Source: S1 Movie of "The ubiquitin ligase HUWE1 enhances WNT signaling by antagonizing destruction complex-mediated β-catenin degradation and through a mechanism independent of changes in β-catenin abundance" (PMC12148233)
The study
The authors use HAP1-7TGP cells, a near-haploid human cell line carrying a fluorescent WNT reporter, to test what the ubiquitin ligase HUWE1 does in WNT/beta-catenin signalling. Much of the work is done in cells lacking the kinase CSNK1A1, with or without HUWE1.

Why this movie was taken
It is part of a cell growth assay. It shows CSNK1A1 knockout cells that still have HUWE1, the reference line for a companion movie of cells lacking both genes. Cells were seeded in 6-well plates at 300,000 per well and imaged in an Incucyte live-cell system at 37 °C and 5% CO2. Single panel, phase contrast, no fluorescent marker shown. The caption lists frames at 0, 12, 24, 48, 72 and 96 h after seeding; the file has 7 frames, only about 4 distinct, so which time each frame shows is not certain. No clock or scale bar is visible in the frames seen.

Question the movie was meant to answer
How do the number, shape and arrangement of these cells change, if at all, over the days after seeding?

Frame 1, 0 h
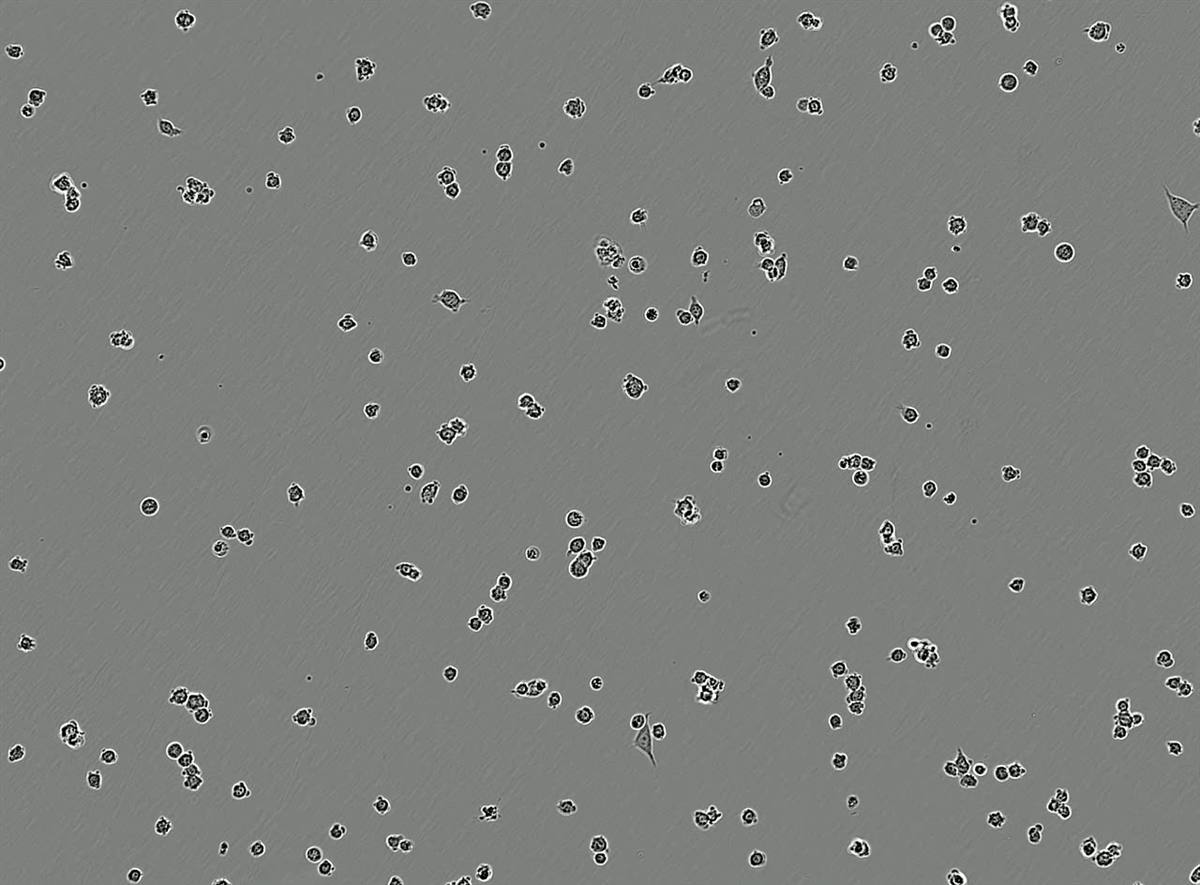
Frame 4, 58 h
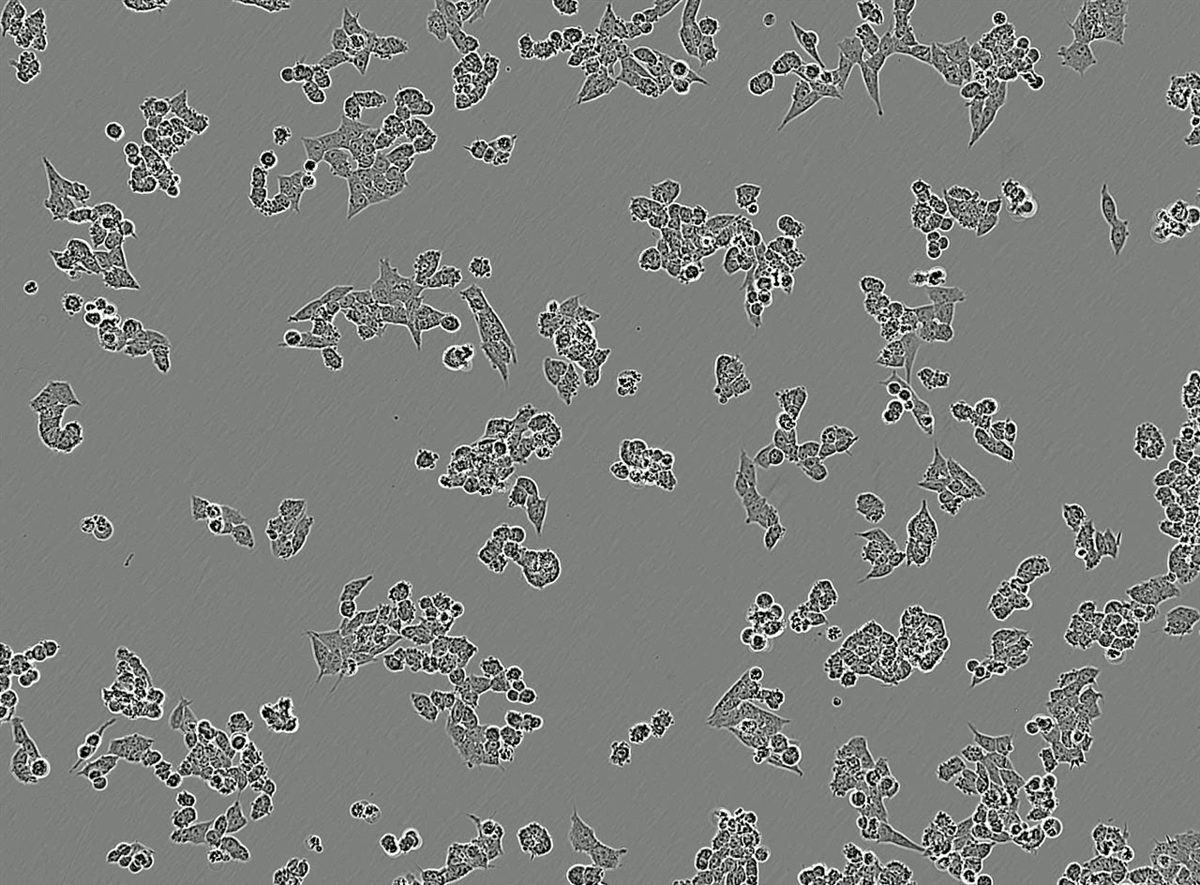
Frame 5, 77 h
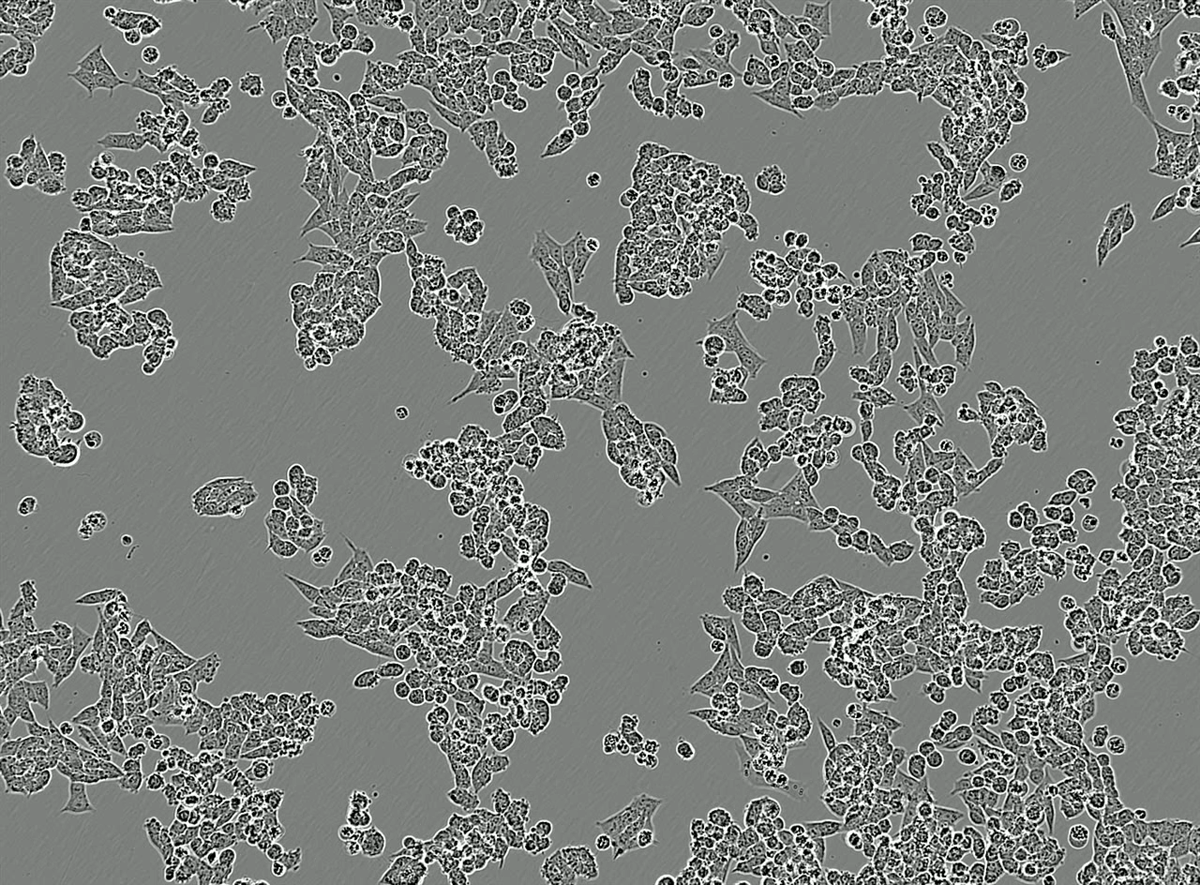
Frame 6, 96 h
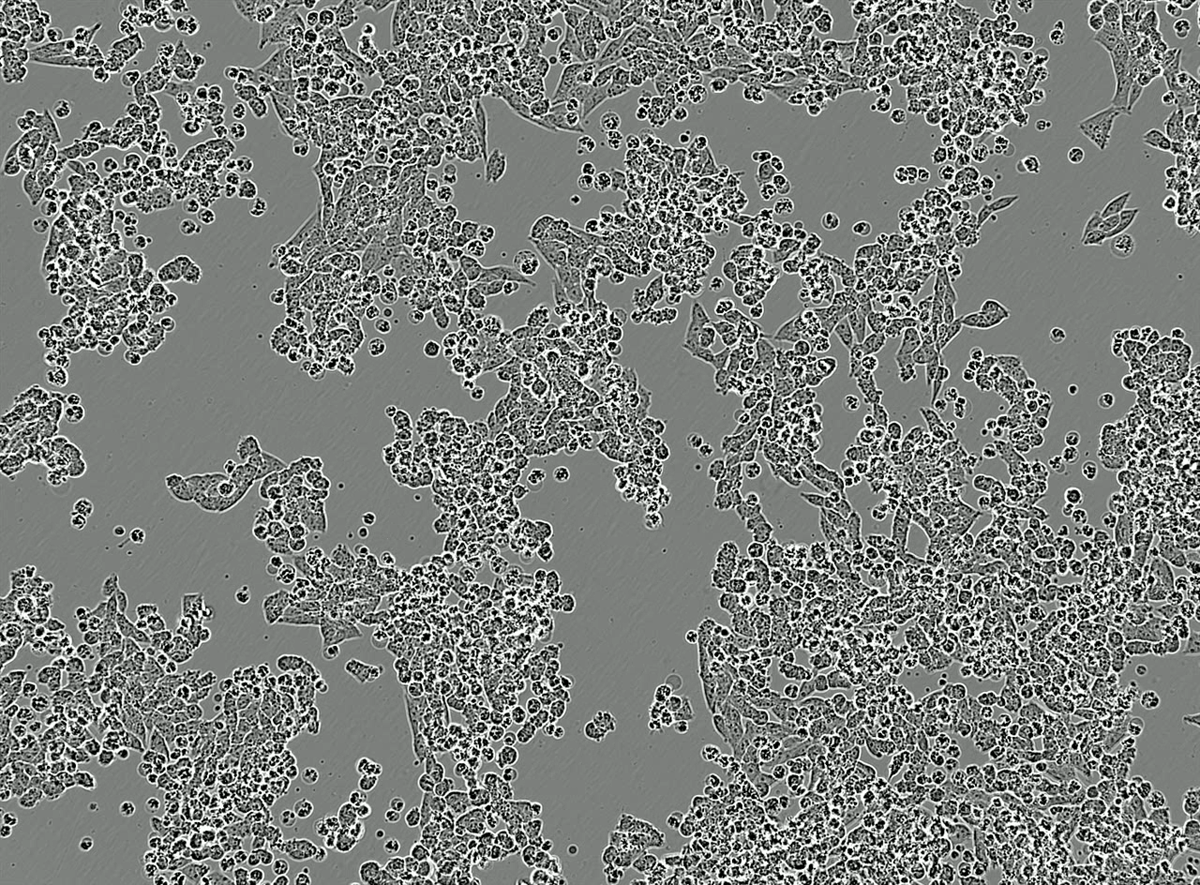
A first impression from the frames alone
Compact, smooth-edged islands seem to loosen into individually rounded cells late in the movie. In frame 5 several islands are tight, with smooth outer contours and cell bodies pressed together. In frame 6 the islands at the same places consist largely of bright, separately outlined round bodies with ragged borders. The notes explain late brightness by crowding and piling, but this resembles a loss of compaction in place, and it also occurs in islands that still have free plastic beside them. Possible causes are weakened cell-cell adhesion, a rise in cortical contractility, exhausted or acidified medium, more mitotic rounding, or early death. A change of beta-catenin between its junctional and signalling pools is a speculative further option. If real, the last time point mixes growth with a change of cell state, which would affect area-based comparison with the HUWE1-deficient line.

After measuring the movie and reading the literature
Cell islands become rounder and shed cells late
Between the third and fourth day after seeding, the patches of these human cells gain rounded edges and loose round cells, a change the companion cell line did not clearly show, but the movie cannot tell whether old cells let go or new round cells were added.

What cannot be tested comes first. Frames are 24 h apart, phase contrast only, one field per line, with no marker. Whether existing cells let go, or round daughters were added over them, cannot be decided.

What is seen is a real late change. HAP1 cells here grow as patches. Between frames 5 and 6 (72 and 96 h by order and caption), the left and centre islands take on many small granular round bodies at their rims and on top. Cell-sized rounded arcs along edges had been falling, then rise in 29 of 42 tiles, and blur or sharpening does not reproduce this. Loose round bodies go from 8 to 19. Granular texture rises in 8 of 8 measurable islands, although texture alone is focus-sensitive.

Several measurements limit this. Edge notches rise in 31 of 42 tiles but did so equally in the step before (33 of 45), so raggedness is a steady trend. The named centre island shows no arc rise. Solidity falls in 3 of 4 island boxes. Granular, rounded cells were as common in the first day.

My first reading, that a flat layer persists beneath, is narrowed. Some flat cells are plain in frame 6, but only 0.092 of flat pixels stay flat where both frames have cells (unaligned frames). Covering and retraction would both do this.

The companion HUWE1-deficient line does not repeat the late signs: arcs up in 17 of 41 tiles, loose bodies 5 to 2, texture up in 5 of 9 islands. It does gain notches (37 of 41 tiles). It was flatter already at 12 h, so this may be a standing difference between two lines. Diploid HAP1 cells are flatter, and the authors note clonal variability. HUWE1 aids junction disassembly in MDCKII cells, which fits but proves nothing here.

Ordinary growth of a poorly spreading line remains the likeliest cause (about 0.50): coverage and cell number still rise. Local crowding alone fails, because the texture rise does not track local coverage. Spent medium (0.20) and loss of adhesion (0.18) stay open; a beta-catenin pool shift is untested.

The paper plots cell number only, in Fig 1D, and searches found no mention of shape. At 96 h the lines have similar relative counts but cover 0.660 and 0.788 of the field, so area should not stand in for number.

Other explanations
1. Whole-well stress, such as spent medium, makes cells retract: about 0.20. For: independent of local density; flat texture lost; small specks 13 to 18 (37 to 80 per million free pixels); no medium change described for the assay. Against: specks rise in the companion too (7 to 23) though it stays flat; cell number still rises.
2. Loss of cell-cell or substrate adhesion, or raised contractility, tied to genotype: about 0.18. For: late arcs and loose bodies only in this movie. Against: the companion was already flatter at 12 h (dark texture 0.095 against 0.123), so the contrast may be a standing clonal or ploidy difference; no marker; one field per line. A beta-catenin pool shift is untested.
3. Mainly death or mitotic rounding: about 0.08. For: loose bodies are small (median 16.7 px, n=16) and granular. Against: frame 5 bodies measured the same (16.5 px, n=5); no marker.
4. Focus or contrast only: about 0.03. It can inflate texture, but arcs and notches barely respond to blur or sharpening in this movie.

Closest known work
Nearest: PMC7673356 (opened in passages). Diploid HAP1 cells are larger and flatter than haploid ones and gain confluence faster. Same: the flat-versus-thick difference seen between the two movies. Differs: no late rounding or shedding in the passages read.
PMC10877462 (opened in passages): wild-type HAP1 reached maximum density at 48 h, BAP1-KO a lower plateau during day 4, with less adhesion/spreading. Differs: other gene; no island loosening in those passages.
PMC4542307 (opened in passages): HUWE1 degrades TIAM1 and aids junction disassembly in HGF-treated MDCKII cells. Same direction as the flatter HUWE1-deficient line; differs in cells and stimulus.
PMC6826034 (opened in passages): Ck1-alpha lowers junctional beta-catenin in fly epidermis, so its loss would predict firmer junctions.
PMC10896346, the preprint: seen in search, not opened.
Left as new: only a late, one-field rise in rounded edges and loose bodies in the CSNK1A1-deficient line.

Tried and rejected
Edge notches as a late sign: rejected, they rise equally in the step before. A persisting flat layer as general explanation: narrowed, flat texture is mostly lost in place. 'The companion repeats it': narrowed to notches. Texture as sole proof: rejected, focus-sensitive. Ring-template counting, large-hole-filled coverage, smoothed-perimeter roughness and opening loss: unreliable or uninformative. Raw registration from frame 5 to 6 failed; mask registration gave 6.5, 3 px. Local crowding: no correlation with texture rise.

